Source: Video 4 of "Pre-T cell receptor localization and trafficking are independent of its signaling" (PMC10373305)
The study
The authors express the complete pre-T cell receptor (preTCR) or the mature αβ T cell receptor (αβTCR) in HEK293T cells, a non-immune line, and compare where the two receptors go in the cell.

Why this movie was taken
It is part of a set following receptors from the cell surface, with αβTCR or preTCR and different endosome markers. Here live, transiently transfected HEK293T cells express αβTCR with GFP on the extracellular end of TCRβ (GFP not shown). A fluorescent anti-GFP nanobody (Nb-AF647) is added to the medium at t = 0; it cannot enter a cell unless bound to a receptor that is taken up. Panels, left to right: nanobody (red in overlay), mScarlet-RAB7A, late endosome marker (green), LAMP1-BFP, lysosome marker (blue), overlay. Spinning-disk confocal, 37°C. The printed clock runs from 00:01 to 00:44 min; the methods give one image per minute (the caption says 1 frame/s). Scale bar 10 µm.

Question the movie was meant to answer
Where is the nanobody signal over time, and how does it relate to the RAB7A and LAMP1 compartments?

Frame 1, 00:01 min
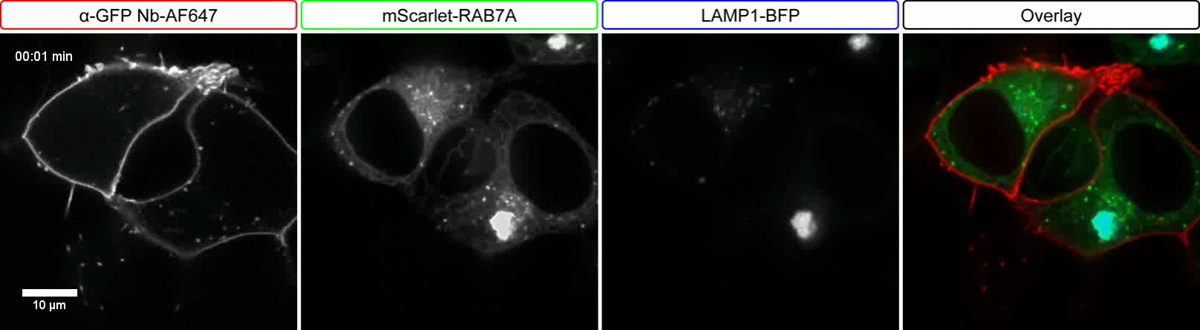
The αβTCR pairs TCRα and TCRβ, and it is known to need the CD3 chains to leave the ER, so these HEK293T cells supply a T-cell receptor with a surface to sit on but little T-cell-specific machinery. Surface receptors can be taken up by endocytosis, then either recycled or sorted through RAB7A-positive late endosomes to LAMP1-positive lysosomes for degradation. Because the nanobody reaches only GFP exposed outside the cell, it tags the surface cohort, and the experiment asks whether that cohort stays, cycles or moves inward.

At one minute the tagged αβTCR is almost entirely at the plasma membrane: nanobody outlines the cells, runs along their contacts and fills a tuft of folds or microvilli where two cells meet, while most of the cytoplasm is dark. The few spots over the lower cell could be surface protrusions or very early uptake.

RAB7A marks puncta beside the nuclei over a diffuse haze, probably its cytosolic pool. LAMP1 is on fine puncta in the upper-left cell and, in the lower cell, on a large mass shared with RAB7A, probably clustered late endosomes and lysosomes enlarged by overexpression. Neither compartment holds obvious nanobody yet, giving a clean baseline.

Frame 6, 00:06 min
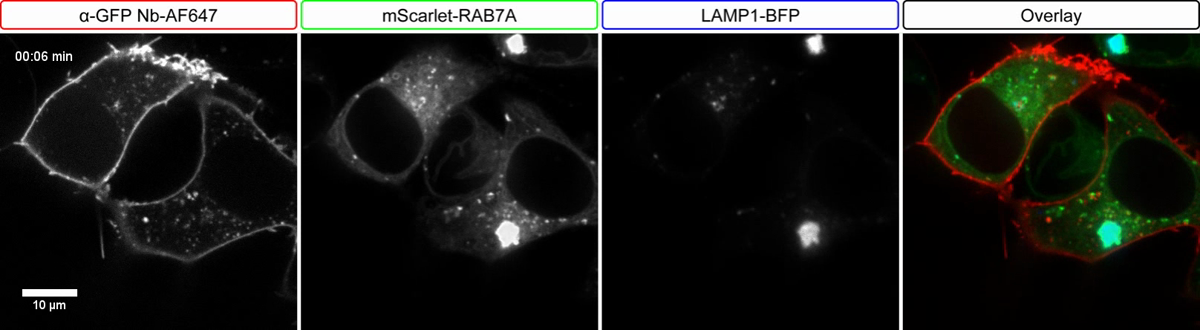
The αβTCR is now being internalised: nanobody puncta are already gathering in the cytoplasm by three minutes, and by six the lower cell holds nearly fifty, against about fourteen spots at one minute, many well inside it. The upper-left cell has about half as many. Because the nanobody cannot enter alone, these puncta report receptors that were at the surface minutes earlier. With no antigen deliberately added, this is probably constitutive endocytosis, and a monovalent nanobody should not crosslink receptors.

In the upper-left cell, a short labelled rod beside the nucleus at 2–5 minutes becomes a small branched cluster by six, lying on a LAMP1-positive patch with little RAB7A. So soon after uptake, degradative lysosomes are unlikely; a pericentriolar recycling compartment, the trans-Golgi network (which newly made LAMP1 also crosses) or a deep membrane fold fits better.

Uptake is only partial, since the plasma membrane and its restless, reshaping protrusions remain strongly labelled. Most other puncta are distinct from RAB7A, although a few touch or overlap RAB7A spots. The large RAB7A/LAMP1 mass still lacks obvious nanobody. Most carriers are probably early or sorting endosomes, unmarked here, so recycling and degradation both remain possible.

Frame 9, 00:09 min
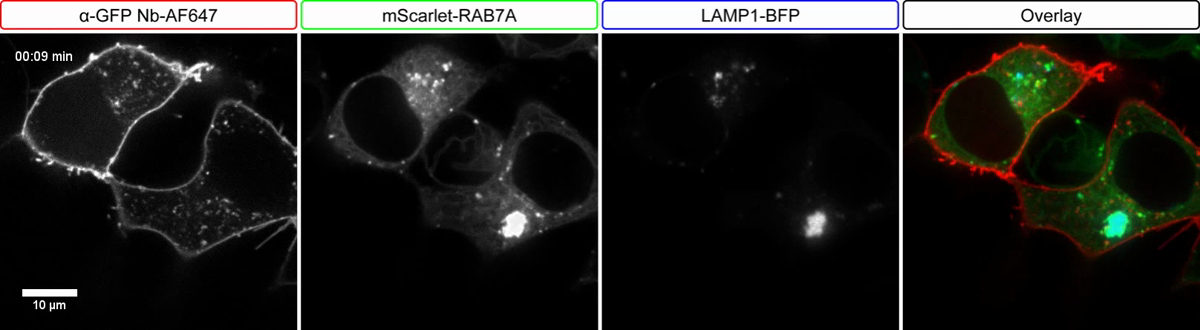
Endocytosis of αβTCR continues, and the upper-left cell is catching up: its nanobody puncta have become more numerous and brighter, many of them in the cytoplasm beside the nucleus, where RAB7A and LAMP1 organelles also gather. This probably reflects carriers moving inward along microtubules as more surface receptor enters. The small cluster against the nucleus persists on its LAMP1-positive, RAB7A-poor site, as a recycling compartment or trans-Golgi network would. A few puncta elsewhere touch or overlap RAB7A, and RAB7A and LAMP1 form larger shared clusters. Most nanobody still lies apart from these, so transfer to late endosomes is at most beginning, and crowding could explain some contacts.

The lower cell keeps many small, scattered puncta without an obvious further rise, and its RAB7A/LAMP1 mass remains without clear nanobody. The plasma membrane still holds most of the label and has itself brightened by about a fifth since the first minutes, so new label is still being added there, by continuing nanobody binding or receptor arrival. The tuft shrinks, but a small focus or position shift could contribute, so this is not evidence of bulk uptake.

The cell between them serves as a control: it has RAB7A puncta but no nanobody inside or along its free edges, so it probably lacks surface receptor, and uptake elsewhere depends on the receptor.

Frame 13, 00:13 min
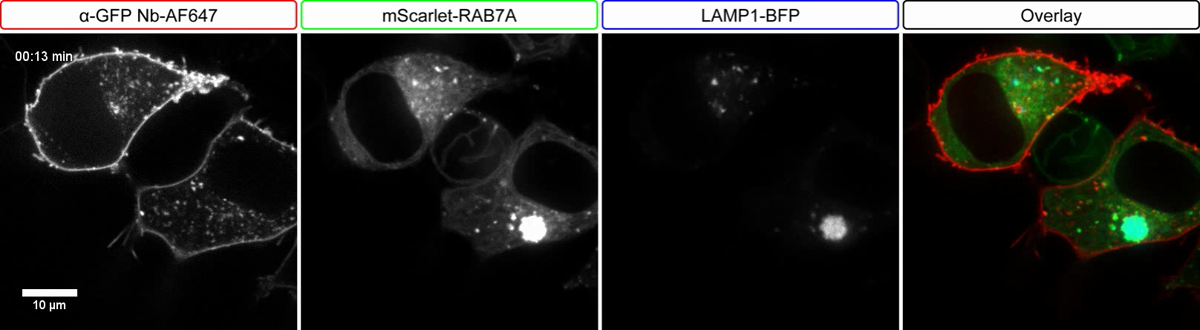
Endocytosed αβTCR continues to build up in vesicles that mostly lack RAB7A. The lower cell, which seemed to have levelled off, now holds somewhat more nanobody puncta, about sixty, scattered through its cytoplasm. In the upper-left cell, the group beside the nucleus persists and brightens; it lies on a LAMP1 body, while RAB7A is only slightly raised there. That combination is odd for a maturing late endosome and again suggests recycling or trans-Golgi membranes, or lysosomes crowded in the same place. RAB7A organelles change position from minute to minute, so brief contacts are expected and sustained delivery is not yet shown. The large RAB7A/LAMP1 mass, now rounder, still holds less nanobody than the cytoplasm around it. Most cargo is probably still in early, sorting or recycling endosomes.

The surface pool remains large. The tuft has spread again into a broad, label-rich protrusion, so its earlier shrinkage was reversible remodelling rather than receptor loss; spots at its base could be membrane folds as well as vesicles. The two labelled cells have also parted at one corner, where the lower cell pulls back leaving nanobody-coated strands, probably retraction fibres.

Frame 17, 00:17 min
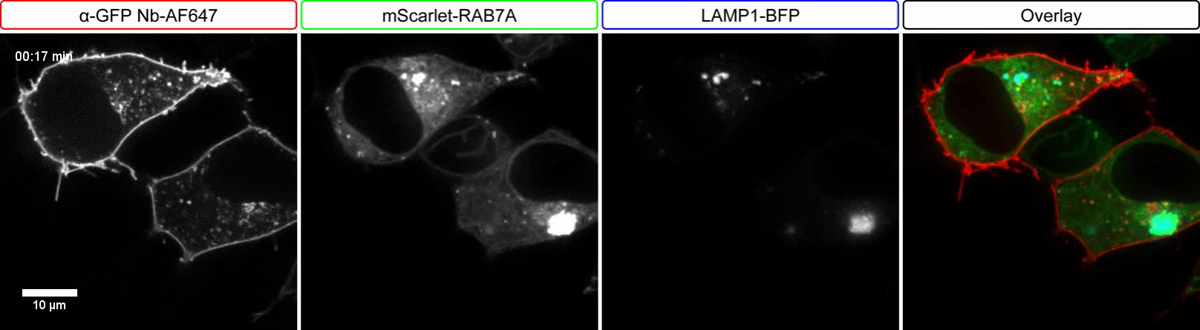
Internalised αβTCR is now being gathered toward the cell centre in the lower cell. Nanobody puncta, scattered at 13 minutes, increasingly collect between the nucleus and the RAB7A/LAMP1 mass, leaving the outer cytoplasm with fewer bright ones. The mass shifts about 5 µm beneath the nucleus while the cluster forms beside it, so both are probably organised by dynein traffic toward the microtubule-organising centre.

Some clustered puncta touch or overlap RAB7A at the mass's flank, but the mass itself holds less nanobody than its surroundings. Proximity therefore does not show lysosomal delivery: the cluster could equally be perinuclear recycling endosomes, unmarked here, or sorting endosomes awaiting maturation.

In the upper-left cell, RAB7A/LAMP1 organelles group into larger bright bodies that take up little nanobody. Nanobody puncta are brighter there, and the densest group stays against the nucleus on its separate LAMP1-positive site, brighter than before. Both plasma membranes stay strongly labelled, now about 40% above the first minutes, so label is still being added at the surface. The tuft narrows again and new nanobody-coated protrusions appear along that cell's lower edge, which continues surface remodelling rather than bulk receptor loss.

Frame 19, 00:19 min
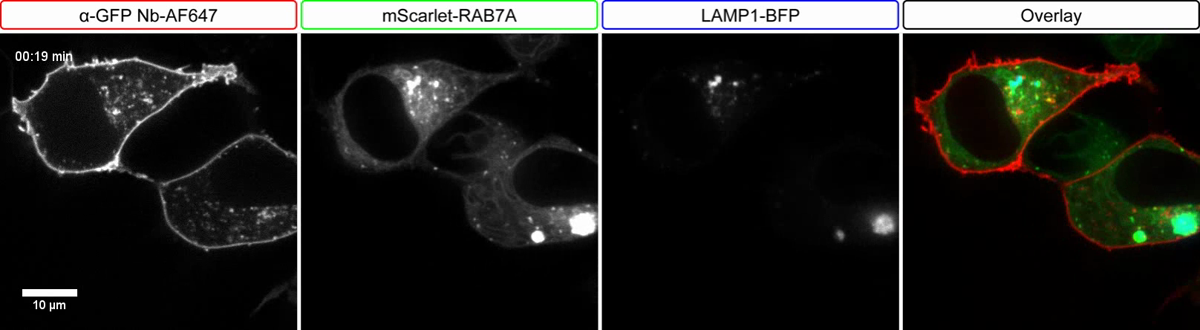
In the upper-left cell, internalised αβTCR stays distributed over many endosomes while some of it clusters briefly. A bright clump with modest RAB7A appears in the outer cytoplasm at 18 minutes and has split into several patches by 19, some touching RAB7A; the number of puncta hardly changes, so this is probably transient clustering of neighbours below optical resolution rather than a general move into fewer, larger endosomes. The steadier group is the one against the nucleus, about three times brighter than its surroundings and still lying on a LAMP1-positive site. Many puncta lack both markers, and the brightest RAB7A/LAMP1 bodies show no more nanobody than the cytoplasm around them.

In the lower cell, a second, smaller RAB7A/LAMP1 body becomes prominent. LAMP1 already marked its site at 16 minutes and faintly at 17, so it probably moved into the focal plane rather than forming anew. Like the large mass, it holds no clear nanobody. The cluster beside that mass tightens, then loosens along the nucleus, so the gathering is dynamic, or partly out of plane.

That cell's trailing corners round up as it retracts, while a beaded nanobody-coated strand again links the two labelled cells. Their surface pools remain large.

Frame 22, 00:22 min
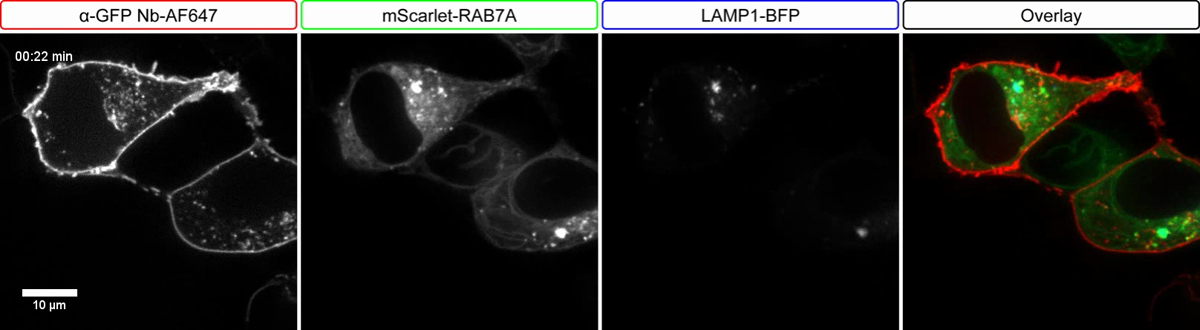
The internal pool of αβTCR in the upper-left cell has stopped growing: it has held about 45 nanobody puncta since around 14–18 minutes, and its surface label has levelled off too. Uptake is therefore probably being matched by exit, as recycling would do, although nanobody supply could also limit it.

Overlap with RAB7A remains modest. In the lower cell, several puncta beside the nucleus and around the smaller RAB7A/LAMP1 body touch or coincide with small RAB7A vesicles. Across both cells, however, only about 30% of puncta lie on bright RAB7A, where about 20% would by chance, with no clear rise on earlier minutes. Some receptor may be entering maturing endosomes; most is not. The large mass has left the field, so its loss is not dispersal.

In the upper-left cell, label spreads over many small puncta at 20 minutes, while the group along the nucleus becomes more elongated, still on LAMP1-positive membrane.

The surface pool remains large and mobile: the tuft appears to extend a nanobody-coated process around the unlabelled cell, reaching the lower cell by 21 minutes. Label along that edge therefore probably belongs to the neighbour, leaving the control cell's interior without clear uptake.

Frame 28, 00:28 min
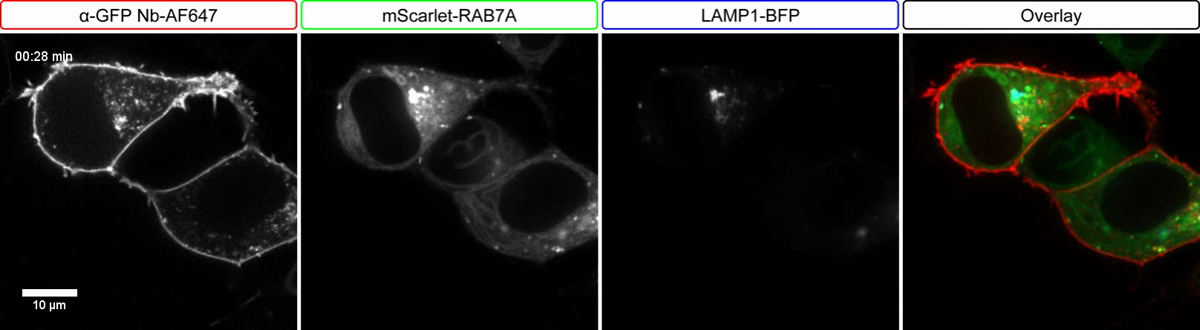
Internalised αβTCR keeps a steady distribution: several nanobody puncta beside the upper-left nucleus coincide with RAB7A, most do not, and the total changes little. The brightest group persists low along the nucleus, apart from the main RAB7A/LAMP1 cluster but on a string of smaller LAMP1 puncta with little extra RAB7A. Having stayed there for some twenty minutes without filling the larger lysosomal bodies, it behaves more like a standing recycling or trans-Golgi pool than cargo passing to degradation, though lysosomes lying just beside it are not excluded. The main cluster holds little more nanobody than its surroundings.

The late organelles themselves are mobile: a RAB7A/LAMP1 body reaches the neck of the tuft by 25–26 minutes, then one lies nearer the cell body at 27, probably through bidirectional microtubule transport. Its brief overlap with nanobody could include the adjacent membrane.

In the lower cell, single nanobody puncta sit on the RAB7A/LAMP1 body at 26 and 27 minutes, a contact or a small delivery. By 28 minutes that body and the scattered puncta fade. RAB7A puncta in the unlabelled cell appear and fade over the same minutes, so a focal shift is likelier than degradation. Surface label remains strong, and the unlabelled cell still shows no clear uptake.

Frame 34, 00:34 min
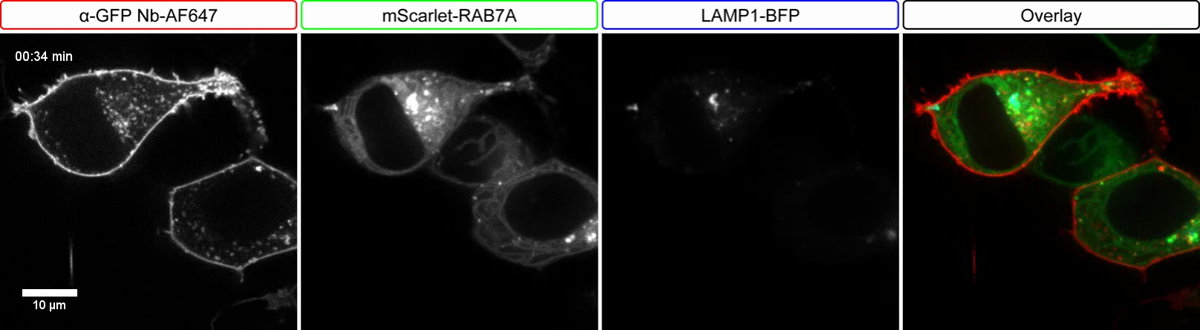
Endocytosed αβTCR is no longer accumulating: the upper-left cell still holds just under fifty nanobody puncta and a flat cytoplasmic signal, so uptake is probably balanced by return to the surface. The low group along the nucleus remains the brightest site at 30–32 minutes, on LAMP1-positive puncta, then loosens by 33–34 as bright puncta spread through the cytoplasm beside it. Several coincide with RAB7A, but the share stays near a quarter to a third, little above chance. The main LAMP1-rich cluster gains little nanobody, so substantial lysosomal accumulation is not seen.

In the lower cell, the RAB7A/LAMP1 body returns by 29–30 minutes and stays bright through 33, supporting a focal shift at 28 rather than degradation. Nanobody puncta sit on it at 29 minutes and beside it afterwards, without filling it. By 33–34 minutes, a larger nanobody punctum beneath its upper membrane partly overlaps RAB7A, so such contacts are not confined to the cell centre.

RAB7A organelles also enter the tuft's neck, and a RAB7A/LAMP1 body lies at the opposite, tapered tip by 34 minutes, probably through outward microtubule transport; nanobody there may be membrane. The labelled cells pull apart at their shared corner, yet both surface pools remain large.

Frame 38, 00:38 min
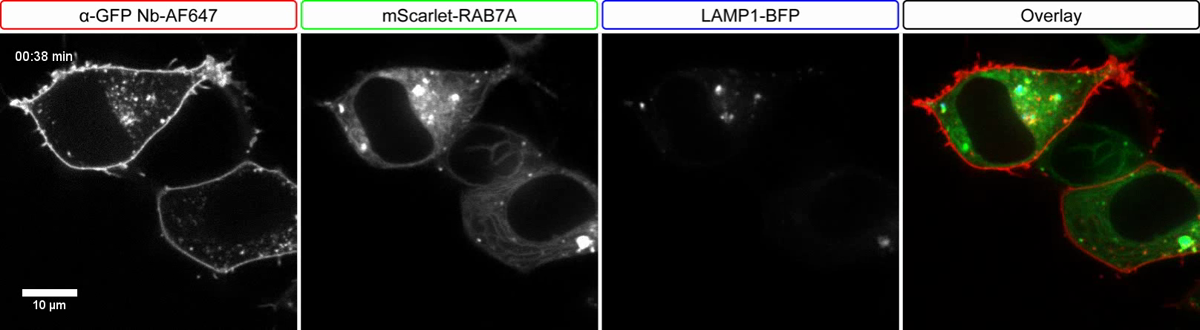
Internalised αβTCR now shares its perinuclear site with RAB7A as well as LAMP1. In the upper-left cell, the group of nanobody puncta low beside the nucleus, already associated with LAMP1, coincides at 36 minutes with a RAB7A body that also carries LAMP1, and the three signals meet there again at 38. A minority of receptor may be reaching late endosomes or lysosomes, although within the group the fine spots match only loosely and crowding could mimic shared membrane. The older, brightest LAMP1 cluster compacts and holds no more nanobody than its surroundings at 36–37 minutes, so any entry is selective or slow.

A RAB7A/LAMP1 body near the tuft's neck at 36–37 minutes lies deeper in the cytoplasm by 38, about 3 µm away, with nanobody puncta on or against it, probably after inward microtubule transport. Another RAB7A body on the nucleus's far side lacks clear label.

The lower cell's puncta look fainter by 38 minutes, but focus, and the part of the cell beyond the field, could explain this; its RAB7A/LAMP1 body, larger at the field's edge, has nanobody puncta at its rim rather than throughout. Surface label stays strong.

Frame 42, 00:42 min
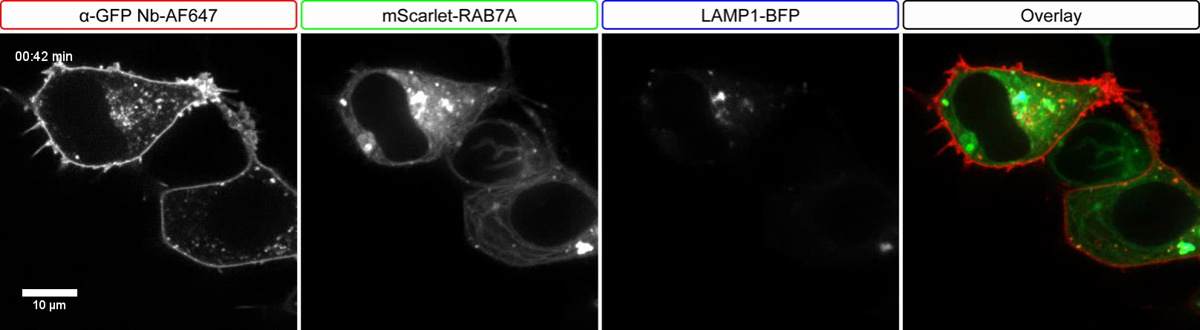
Internalised αβTCR keeps exchanging position with late endosomes rather than settling in lysosomes. In the upper-left cell, nanobody puncta spread out by 40 minutes, many touching or overlapping RAB7A, then are densest beside the nucleus again at 42. The low group itself loosens: LAMP1 lies partly beside nanobody at 39 minutes, and by 41–42 the brightest LAMP1 is about 2 µm away, so the shared site is not a fixed organelle. The body that came from the tuft's neck still carries nanobody along its edge at 39 and 42 minutes, the best single candidate for late-endosome entry. The brightest RAB7A/LAMP1 cluster holds only modestly more nanobody than its surroundings, so lysosomal entry remains limited.

The surface pool stays large and active: the tuft's labelled process broadens along the unlabelled cell by 42 minutes, and spikes lengthen at the opposite end. The unlabelled cell moves RAB7A vesicles without clear nanobody uptake.

RAB7A also traces fine strands in the lower cell and nuclear-envelope-like folds in the unlabelled cell, so its haze is probably partly ER-associated excess, not purely cytosolic; overlap with haze should not count.

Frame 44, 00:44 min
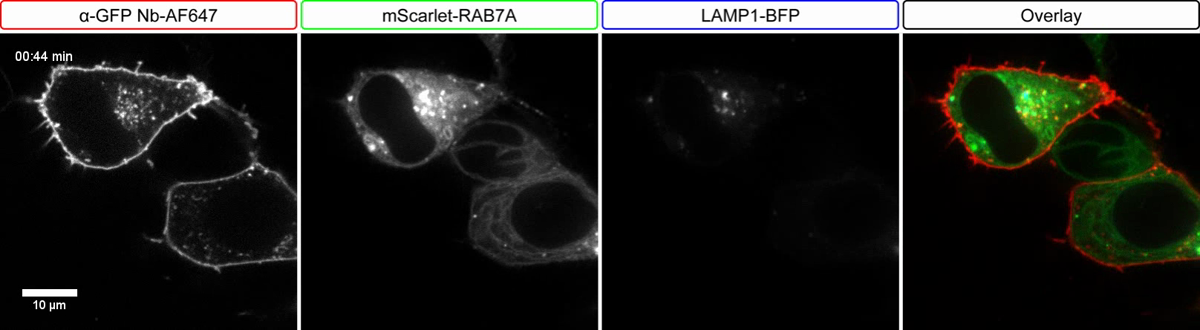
Internalised αβTCR ends the movie mostly in a dense group of endosomes beside the upper-left cell's nucleus. Many nanobody puncta there touch RAB7A at 44 minutes, and a pair in the tuft's neck at 43 is followed by one overlapping RAB7A, but about 30% of puncta lie on bright RAB7A, where a fifth would by chance. The compact LAMP1-rich cluster resolves into several smaller bodies, some beside nanobody but few clearly filled with it. Late-endosome entry is therefore plausible for a minority of the cargo, and lysosomal delivery weakly supported. LAMP1 in this cell is about as strong on average as at the start, so bleaching does not hide a large overlap.

RAB7A also outlines a small ring low beside the nucleus, probably a swollen late endosome with little nanobody inside.

The tuft and its process narrow, and a labelled strand bridges toward the lower cell at 43 minutes, leaving only a fragment at 44. Surface label remains strong. Because it rose over the first fifteen to twenty minutes before levelling off, receptors were still being tagged after the start, so the labelled cohort is not fixed and persistent label does not by itself prove retention or recycling.

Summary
Surface αβTCR is continuously endocytosed by these HEK293T cells, and the nanobody reports it because it enters only on receptors. At 1 minute nearly all label is at the plasma membrane. Puncta are entering by 3 minutes and numerous by 6–13, mostly apart from RAB7A and so probably in early, sorting or recycling endosomes. In the upper-left cell a labelled cluster forms against the nucleus within minutes and stays for most of the movie on a LAMP1-positive site with little extra RAB7A; in the lower cell puncta move toward the nucleus by 17 minutes, probably by dynein transport. From about 14–18 minutes the upper-left cell's internal pool stops growing, and surface label, which had risen by about 40–50%, levels off as well. About 30% of puncta lie on bright RAB7A against 20% by chance, without a clear late increase. The large RAB7A/LAMP1 mass stays nanobody-poor, and other LAMP1 bodies acquire only touching or partial label. A steady internal pool beside a strong surface pool fits uptake balanced by recycling, but continued tagging of receptors prevents proof. The lower cell's late puncta fade, but focus and the field's edge limit interpretation.

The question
Partly answered. The location over time is clear: nanobody starts at the surface (1 minute), appears in cytoplasmic puncta (3–13 minutes) and collects partly beside the nucleus, while much stays at the membrane. Overlap with RAB7A is real but modest: weaker than RAB7A's own overlap with LAMP1, and not clearly growing after about 18 minutes. Lysosomal delivery is weakly supported: the large mass excludes nanobody (9–19 minutes), and the three-way overlap at 36 and 38 minutes loosens afterward. In the companion preTCR movie, nanobody does concentrate in RAB7A/LAMP1 bodies, about twofold or more over surroundings by 40 minutes and up to three- or fourfold by 50–60, so such delivery would be recognisable; this movie ends at 44 minutes. In the companion αβTCR movie with RAB11A, a recycling-endosome marker, nanobody gathers beside the nucleus with RAB11A about 10 minutes after labelling, which supports recycling. Two labelled cells and no recycling marker here leave the final fate open.

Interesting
1. The perinuclear nanobody cluster shares a LAMP1 site from the first minutes, too early and too poor in RAB7A for ordinary degradation. It may be the perinuclear recycling compartment, where slow RAB11 recycling takes place (PMC10323252), lying beside or mixed with trans-Golgi membranes carrying new LAMP1. The place is clear, its identity a guess. RAB11A, Golgi and centrosome markers with a lysosomal acidity dye would test this.

2. The largest RAB7A/LAMP1 mass stays nearly free of nanobody. An unlabelled cell at the field's upper edge has a similar mass, so it does not need surface receptor; it may be an overexpression-induced cluster that fuses poorly with cargo. The exclusion is fairly certain, its cause is not. Pulse-labelled dextran, endogenously tagged markers and electron microscopy would test this.

3. Receptor-coated processes and strands link the labelled cells or spread along the unlabelled one (13, 17–44 minutes). Some are probably retraction fibres; they could leave αβTCR outside the cell or pass it to neighbours. The strands are clear, transfer is speculative. Differently labelled co-cultures, imaged in volume, could show whether receptor changes cells.

4. RAB7A outlines curved, nuclear-envelope-like folds in the unlabelled cell throughout, and fine strands in the lower cell late on. Excess RAB7A may sit on ER and nuclear envelope, probably because its membrane-targeting machinery is saturated; I am moderately sure. ER and lamin markers, expression titration and a GDP-locked mutant would test this.

